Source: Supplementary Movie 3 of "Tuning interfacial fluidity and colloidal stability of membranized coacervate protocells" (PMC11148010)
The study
The authors make cell-free protocells, which are liquid-like coacervate microdroplets formed by phase separation of protamine and folic acid. They coat the droplets with a layer of the polysaccharide dextran, and study how the properties of this layer relate to droplet behaviour. They vary dextran molecular weight or add dextranase, an enzyme that cuts dextran into smaller fragments.

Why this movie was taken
It is part of the dextranase experiments. Droplets coated with 250 kDa dextran are filmed after addition of dextranase (0.18 mg/ml in the matching figure). No living cells are present. Left panel: fluorescence; green is FITC-labelled dextran, and the coacervate material itself is not labelled. Right panel: optical (transmitted light) microscopy of the same field. Imaged on a Leica Stellaris 8 confocal microscope, one frame every 10 s for 30 min; the clock at top right gives real time in seconds. Playback is 10 frames per second. Scale bar 5 µm.

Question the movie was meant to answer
Does dextranase change the dextran coating and the droplets over 30 min, and if so, how and when?

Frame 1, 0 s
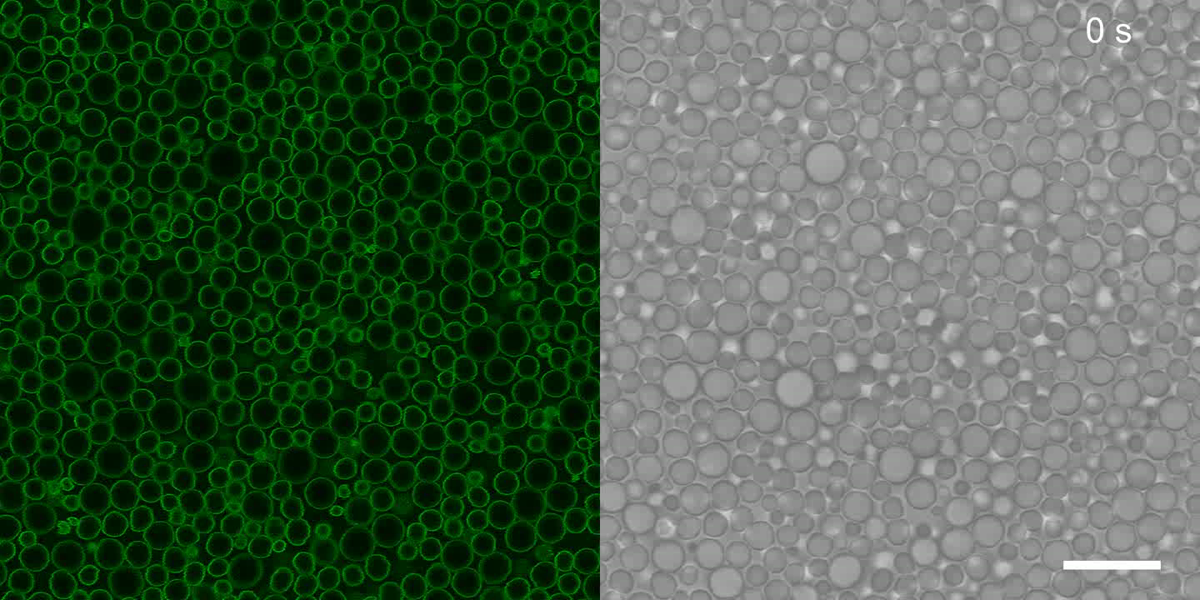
These protocells are droplets of protamine, an arginine-rich cationic protein, condensed with anionic folic acid, probably through charge attraction and stacking of the folate rings. Bare coacervates behave as liquids: when two touch, surface tension drives them to fuse and reduce their total interface. Here 250 kDa dextran sits at that interface as a hydrated polymer coat, which should keep the droplet surfaces apart and resist fusion. Dextranase cuts the α-1,6 links of the dextran backbone, so the experiment asks whether shortening the chains in place loosens, thins or removes the coat, and whether the droplets then merge. FITC reports where labelled dextran is, not how long its chains are, so cutting could begin before the signal changes.

At the start of the recording the coats look intact. FITC-dextran forms a thin, mostly continuous ring around nearly every droplet and is largely excluded from the interior. The droplets, mostly 1–2 µm across, are crowded and often touching, yet they remain round and separate, with no merging pairs evident; this fits a coat that still stabilises them. Some of the largest droplets have fainter rims, perhaps because they carry less dextran per area or because the focal plane misses their equator. Any enzyme action so far has left no obvious mark.

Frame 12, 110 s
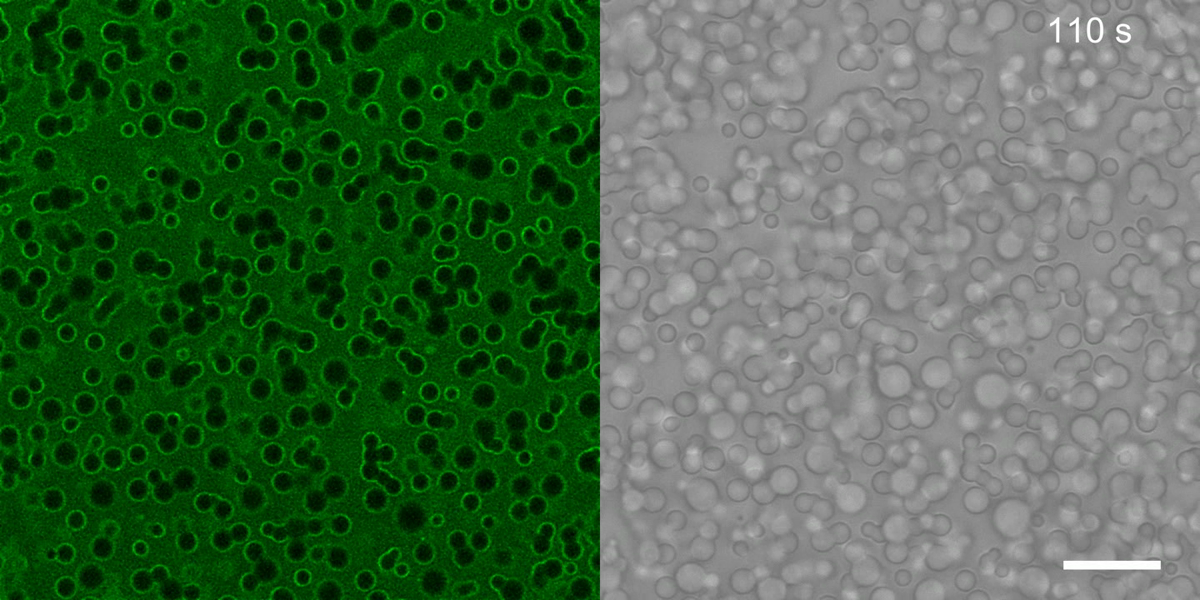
The dextran coats are losing their hold: some FITC-dextran appears to leave the surfaces, and the protocells begin to join. Between 0 and 20 s neighbours are exchanged wholesale, some droplets look distorted and the packing loosens, probably as dextranase solution mixes in; by about 40 s positions hold. Label appears in the fluid during the same stirring. At 0 s the gaps are as dark as the droplet interiors, at 10 s they are clearly brighter, and from about 60 s they brighten again until the fluid stands nearly half as far above the interiors as the rims do. Release of short labelled fragments would produce this. Mixing could also spread unbound dextran, so the second rise, after motion stops, is the better evidence, although out-of-focus coats add to it.

Fusion follows. By 90 s some touching droplets form doublets, and by 110 s many are peanuts or short chains, with continuous dark interiors and FITC-dextran following only the outer contour. Dextran has therefore probably been cleared from, or squeezed out of, the contacts. These necks do not quickly round up, so leftover dextran or a viscous coacervate may be slowing relaxation.

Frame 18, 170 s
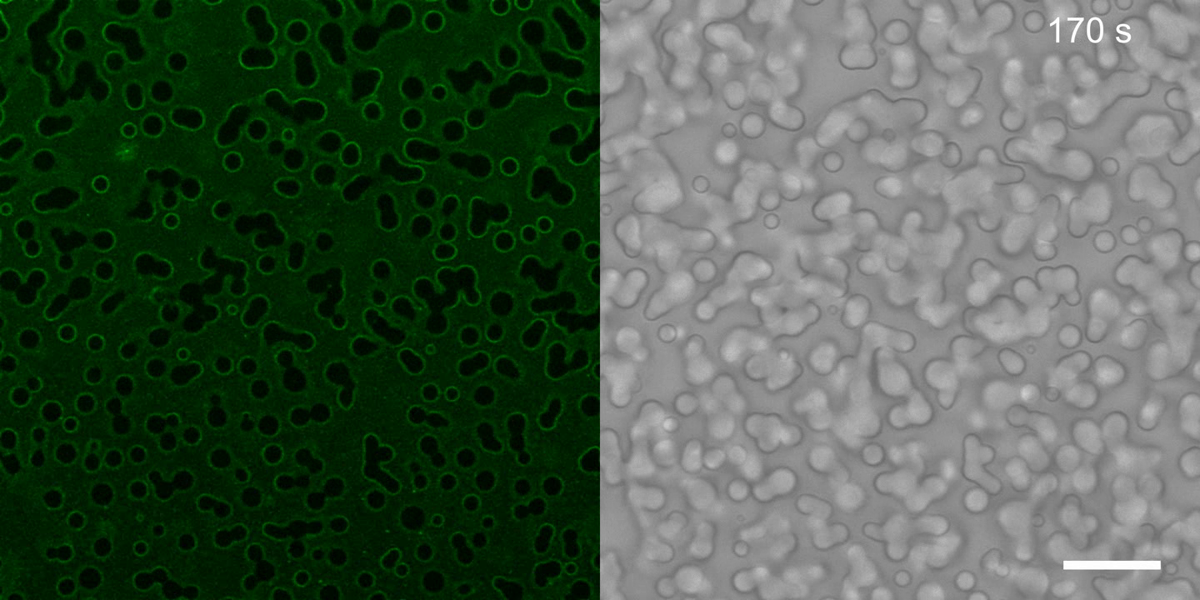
The protocells are now merging as slow liquids. Doublets that had pinched waists at 110 s fill in to become smooth capsules by 170 s, and chains become lobed, branched bodies as surface tension pulls coacervate into the concave necks. Transmitted light shows the same joining above or below the fluorescence plane, where separate spheres give way to irregular masses. Relaxation of micrometre-sized droplets takes tens of seconds, and branched clusters keep their arms, so viscosity, residual dextran or adhesion to the glass is probably resisting it.

Fusion does not require complete loss of the coat: FITC-dextran still outlines many merged bodies. Isolated droplets stay round and ringed, so contact with a neighbour, as well as a weakened coat, decides who fuses. Positions hardly shift, which makes flow an unlikely driver now.

Rims and fluid dim together, unevenly between frames, so absolute intensity may reflect display scaling or focus. Compared with the dark interiors, the fluid keeps nearly half the signal of the rims, so dextran is shared between surface and fluid rather than simply fading.

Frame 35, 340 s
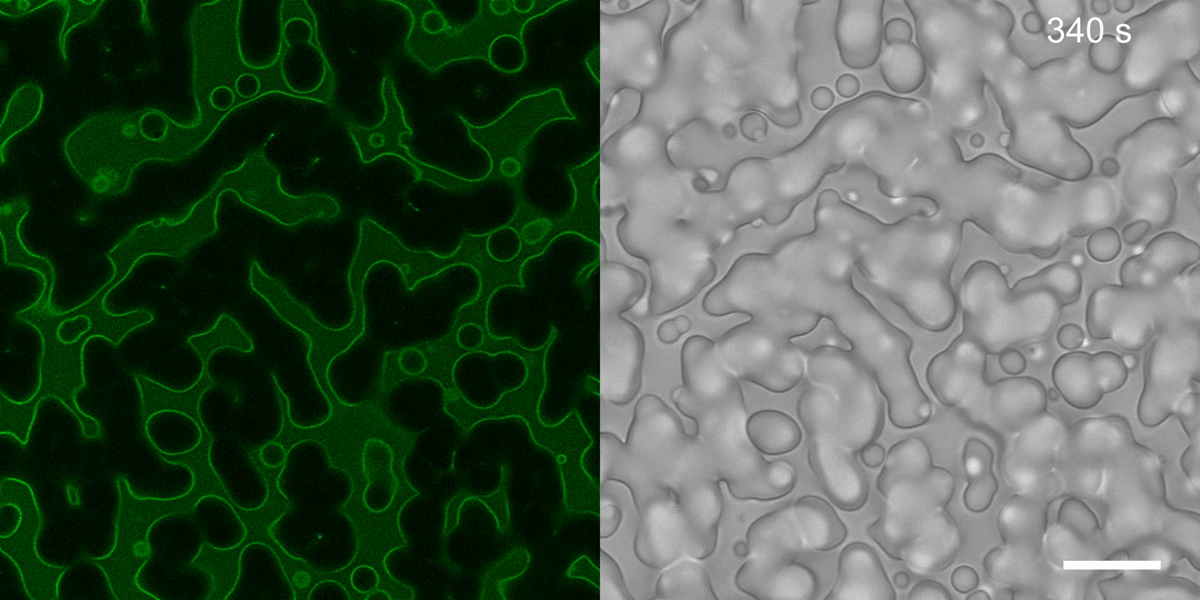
The protocell population is turning into one branched, largely connected liquid. Coacervate bodies join neighbour to neighbour until the merged phase occupies most of the field, and the outside fluid is confined to channels and pockets. Transmitted light shows this growing steadily; the sharper jump in fluorescence between 230 and 260 s is probably partly a focus shift.

Surface tension continues to shorten the interface: one enclosed pocket of fluid shrinks from about 280 to 340 s, and two small touching droplets merge and nearly round up within about 50 s. The large bodies keep their arms, probably because relaxation slows with size and they adhere to the glass.

FITC-dextran still lines these interfaces, so the coat has lost its ability to block fusion without leaving the surface completely. Shortened chains that still bind but repel poorly would explain this. As the interface in this plane shortens by about a third from 210 to 340 s, rims first gain on the fluid, from about 1.7 times its signal at 170 s to 2.2 times at 230–310 s, then slip below 2. Shrinking surfaces may concentrate dextran before the surplus leaves for the fluid, though focus may contribute. A few ringed droplets sit against neighbours apparently unmerged, so contact alone does not decide fusion.

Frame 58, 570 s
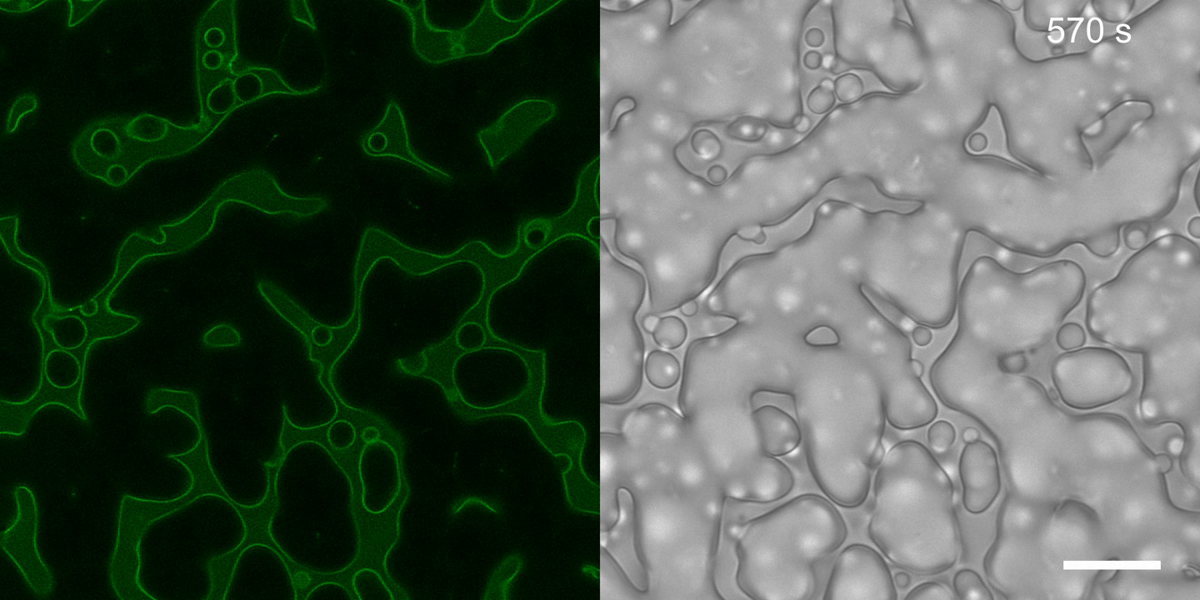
The dextran-lined liquid network keeps coarsening, now mainly by smoothing itself and absorbing small droplets. The lobed body ringed by fluid takes in a small droplet that appears beside it at 380 s: a neck is open by 420 s, and the body is a smooth oval by 490 s. Another droplet arrives in a channel at 460 s, opens into the bulk by 490 s and is nearly flattened by 570 s. The coacervate therefore still flows like a liquid. Channels narrow, and an enclosed pocket shrinks and rounds, so its fluid probably escapes above the plane.

Newcomers probably settle from above, since bright, lens-like spots multiply over the merged layer in transmitted light. At 460 s some carry brighter FITC-dextran rims than nearby bodies, perhaps a denser or less digested coat. That coat does not always fail: one brightly ringed arrival in the upper channel is joined by a second droplet by 540 s, and both stay separate. In the left channel two larger stacked droplets draw together without joining from about 420 to 570 s, although each has fused with a smaller droplet. Residual coat or a thin fluid film may delay individual contacts.

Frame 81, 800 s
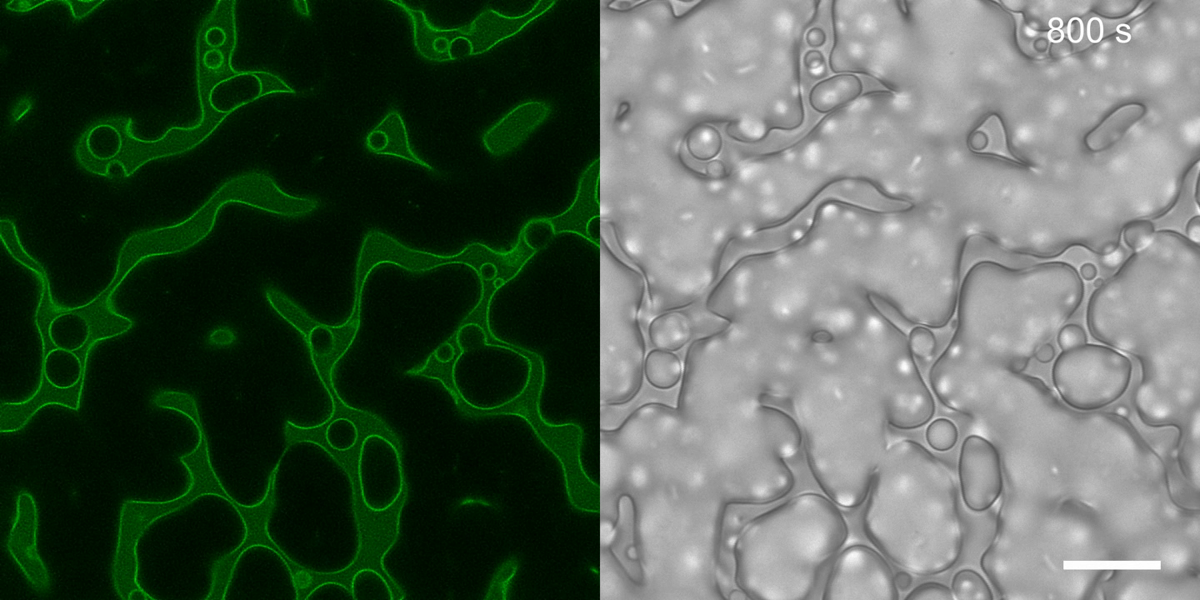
The coacervate has entered a slower phase: the large dextran-lined network changes little, and most change comes from small droplets joining it or each other. In the upper-left fluid pocket, two neighbours that lay side by side for minutes open a neck at about 620–650 s, are one oval by 720 s, and are still not round at 800 s. Beside the elongated island, a touching droplet is absorbed and the island's contour is smooth by 720 s. The droplet resting on the larger oval island near the right-hand channel loses the label at its contact between about 700 and 800 s. The film between coacervate bodies can therefore clear over a minute or more after a long wait, as expected if residual dextran or trapped fluid must drain first. Both stacked pairs, in the left and upper channels, remain separate.

The enclosed central pocket loses about a third of its area, but the total interface shortens by only a few per cent, so adhesion to the glass is probably pinning the arms. More bright spots over the merged layer and new droplets in the channels fit continued settling.

FITC-dextran still lines the remaining interfaces and fills the fluid. Further cutting may be continuing, but this label cannot show it.

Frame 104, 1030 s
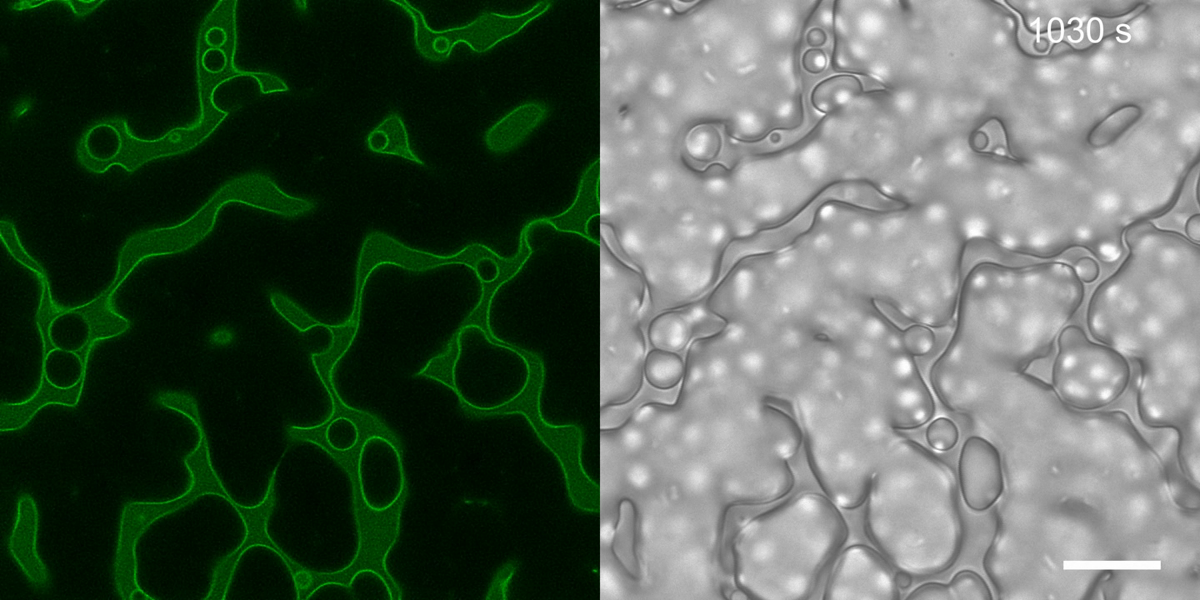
The coacervate network keeps growing by delayed fusion of small droplets, while its large arms stay nearly still. Contacts give way one by one. The oval in the upper-left pocket loses the dextran between itself and the bulk from about 850 s, and by 1030 s it is a bay of the merged phase, its free side still ringed. The droplet wedged in the right-hand channel has joined the bulk by 920 s. A small droplet beside the right-hand oval island is open to the bulk by about 860–920 s and nearly flattened by 1030 s. The island's own bulge, left by the droplet it took in, persists, so relaxation remains slow, probably because of viscosity or adhesion.

Settling gains support: a bright droplet appears over a small channel droplet at 840 s, and one larger droplet occupies that place by 920 s. The lower droplet of the upper stacked pair also enlarges beneath a bright newcomer, which brings it up against its partner by about 1000 s. It therefore probably takes in one neighbour while resisting another. Many more bright spots over the bulk fit settling too, though focus contributes.

FITC-dextran still lines the boundaries. Both stacked pairs remain separate, so residual coat or trapped fluid still protects some contacts. The central pocket has almost stopped shrinking.

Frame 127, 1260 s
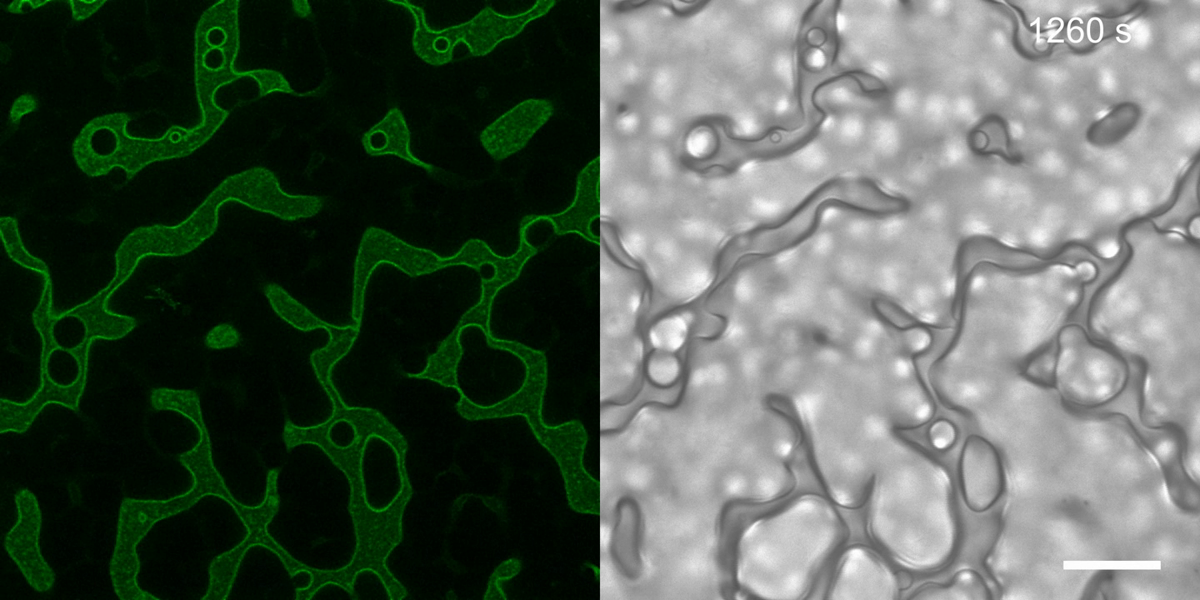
The coacervate network has nearly stopped coarsening. Most arms, fluid channels and enclosed pockets keep their outlines through 1220 s, so the remaining surface tension is probably balanced by pinning on the glass, or relaxes these large bodies too slowly to see. What still changes is the dextran trapped at contacts. In the left channel the two stacked droplets, pressed together for minutes, lose most of the label between them from about 1030 to 1100 s, leaving a faint line. The small droplet at the bend of the right-hand channel loses its dividing rim against the bulk between about 1050 and 1200 s. Both keep almost their old outlines, so the coat can leave a contact without the bodies quickly rounding up; a narrow neck or pinned edges could explain this. The upper stacked pair is different: its contact stays strongly labelled, and neither droplet yields.

The broader channels, smaller droplet outlines and speckled label at 1260 s probably reflect a focus shift, because transmitted light blurs at the same time; they are not good evidence of retracting coacervate or newly released dextran. If this plane is nearer the glass, the speckles could be dextran adsorbed there. The same shift softens the bright spots over the bulk, so their number is a weak measure of settling.

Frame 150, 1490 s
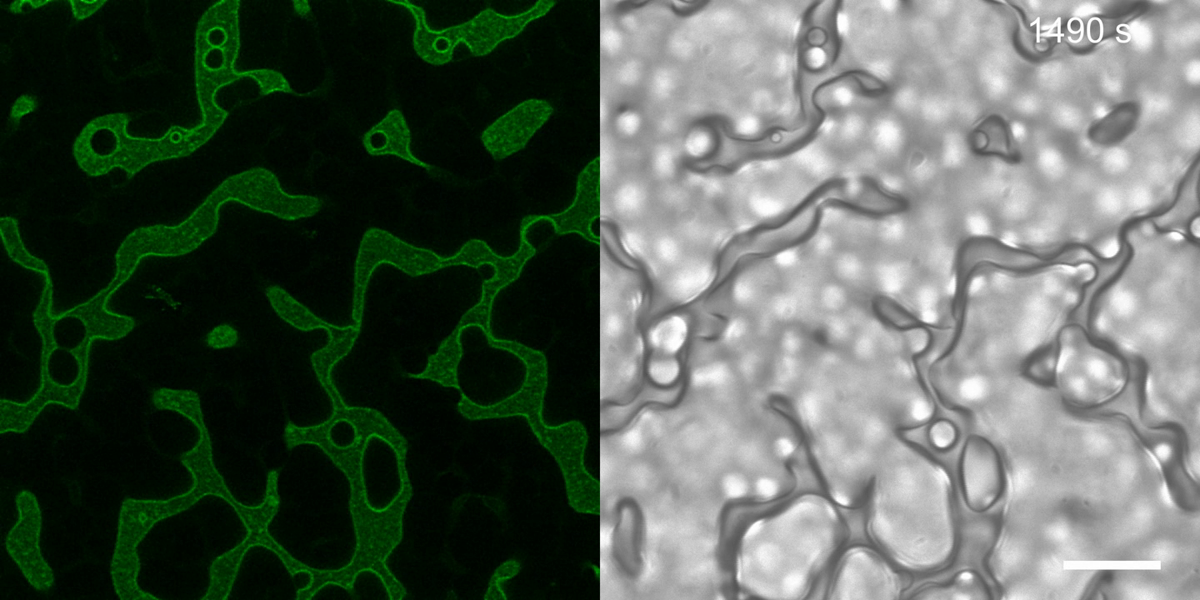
The coacervate network has effectively stalled. Over nearly four minutes the arms, channels and enclosed pockets keep almost the same FITC-dextran outlines, even at narrow tips where curvature should drive retraction fastest. That favours pinning on the glass over viscosity alone, because the same material rounded small bodies within minutes earlier. No new fusion is clear. The droplet at the bend of the right-hand channel still bulges beside a faint dividing line, which may be dextran trapped low in the contact. The line between the two stacked droplets in the left channel fades further, but the pair does not round up. The upper stacked pair stays separate, so some contacts remain protected.

Rims keep about 1.8 times the signal of the fluid until about 1430 s, and only begin to lose ground by 1490 s. The coat that remains is therefore stable for most of this interval.

Activity continues above this plane. Bright spots over the merged layer gain number and contrast while the fluorescent outlines hold steady, so a focus change is a weaker explanation here. Known droplets in the channels also look bright in transmitted light, whereas fluid channels look dark, so droplets or coacervate domes fit the spots better than fluid vacuoles.

The speckled label largely keeps its pattern, consistent with dextran adsorbed near the glass rather than free fragments.

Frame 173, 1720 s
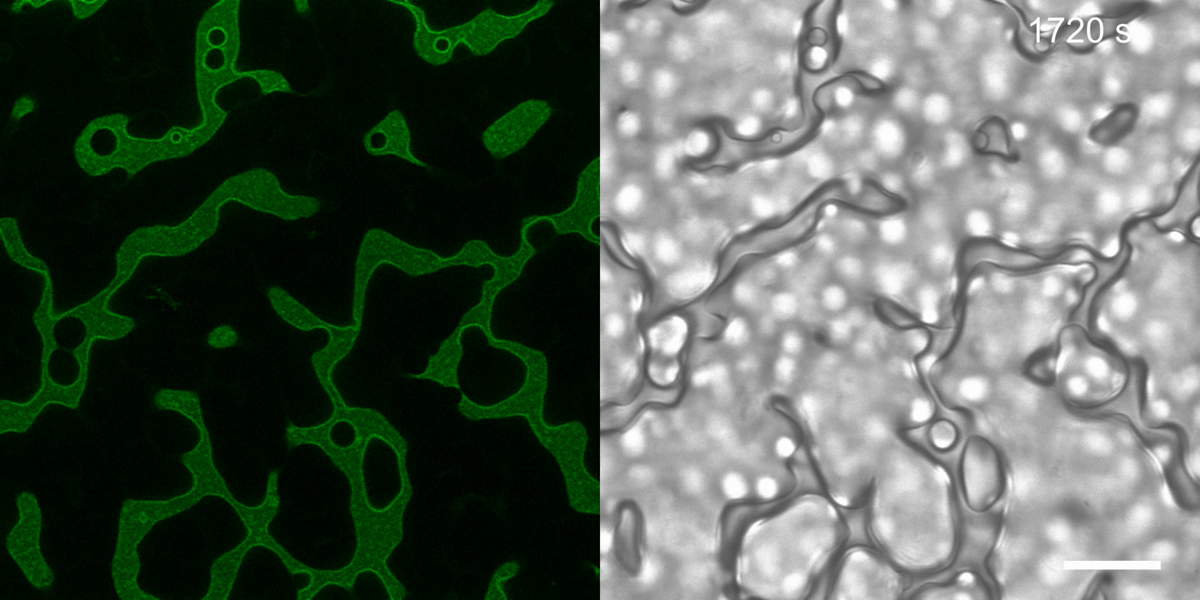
The dextran coat now loses ground to the fluid while the coacervate network stays arrested. Rims fall from about 1.6 times the fluid signal at 1490 s to about 1.25 times by 1720 s. Speckled dextran fades around 1640–1680 s and partly returns by 1720 s, along with a small branched mark beneath the merged coacervate, which suggests a small focus drift through dextran adsorbed or trapped at the glass. The loss of rim contrast continues through both states and the boundaries stay equally sharp, so this drift alone does not explain it. Slow release of bound dextran fits, but so would faster bleaching of bound label than of fluid label that is replenished by diffusion.

Arms, narrow channels and enclosed pockets barely move, so pinning on the glass still looks the best explanation. The dividing lines at the bend of the right-hand channel and between the two left-channel droplets become very faint, yet the bulge and the waist remain, so these contacts have probably opened without relaxing. The upper stacked pair remains two ringed droplets, now in contact for more than ten minutes, so dextranase has not made every contact fusible.

Above the plane, many bright spots hold their positions and gain contrast. If they are settled droplets, they are waiting minutes to merge.

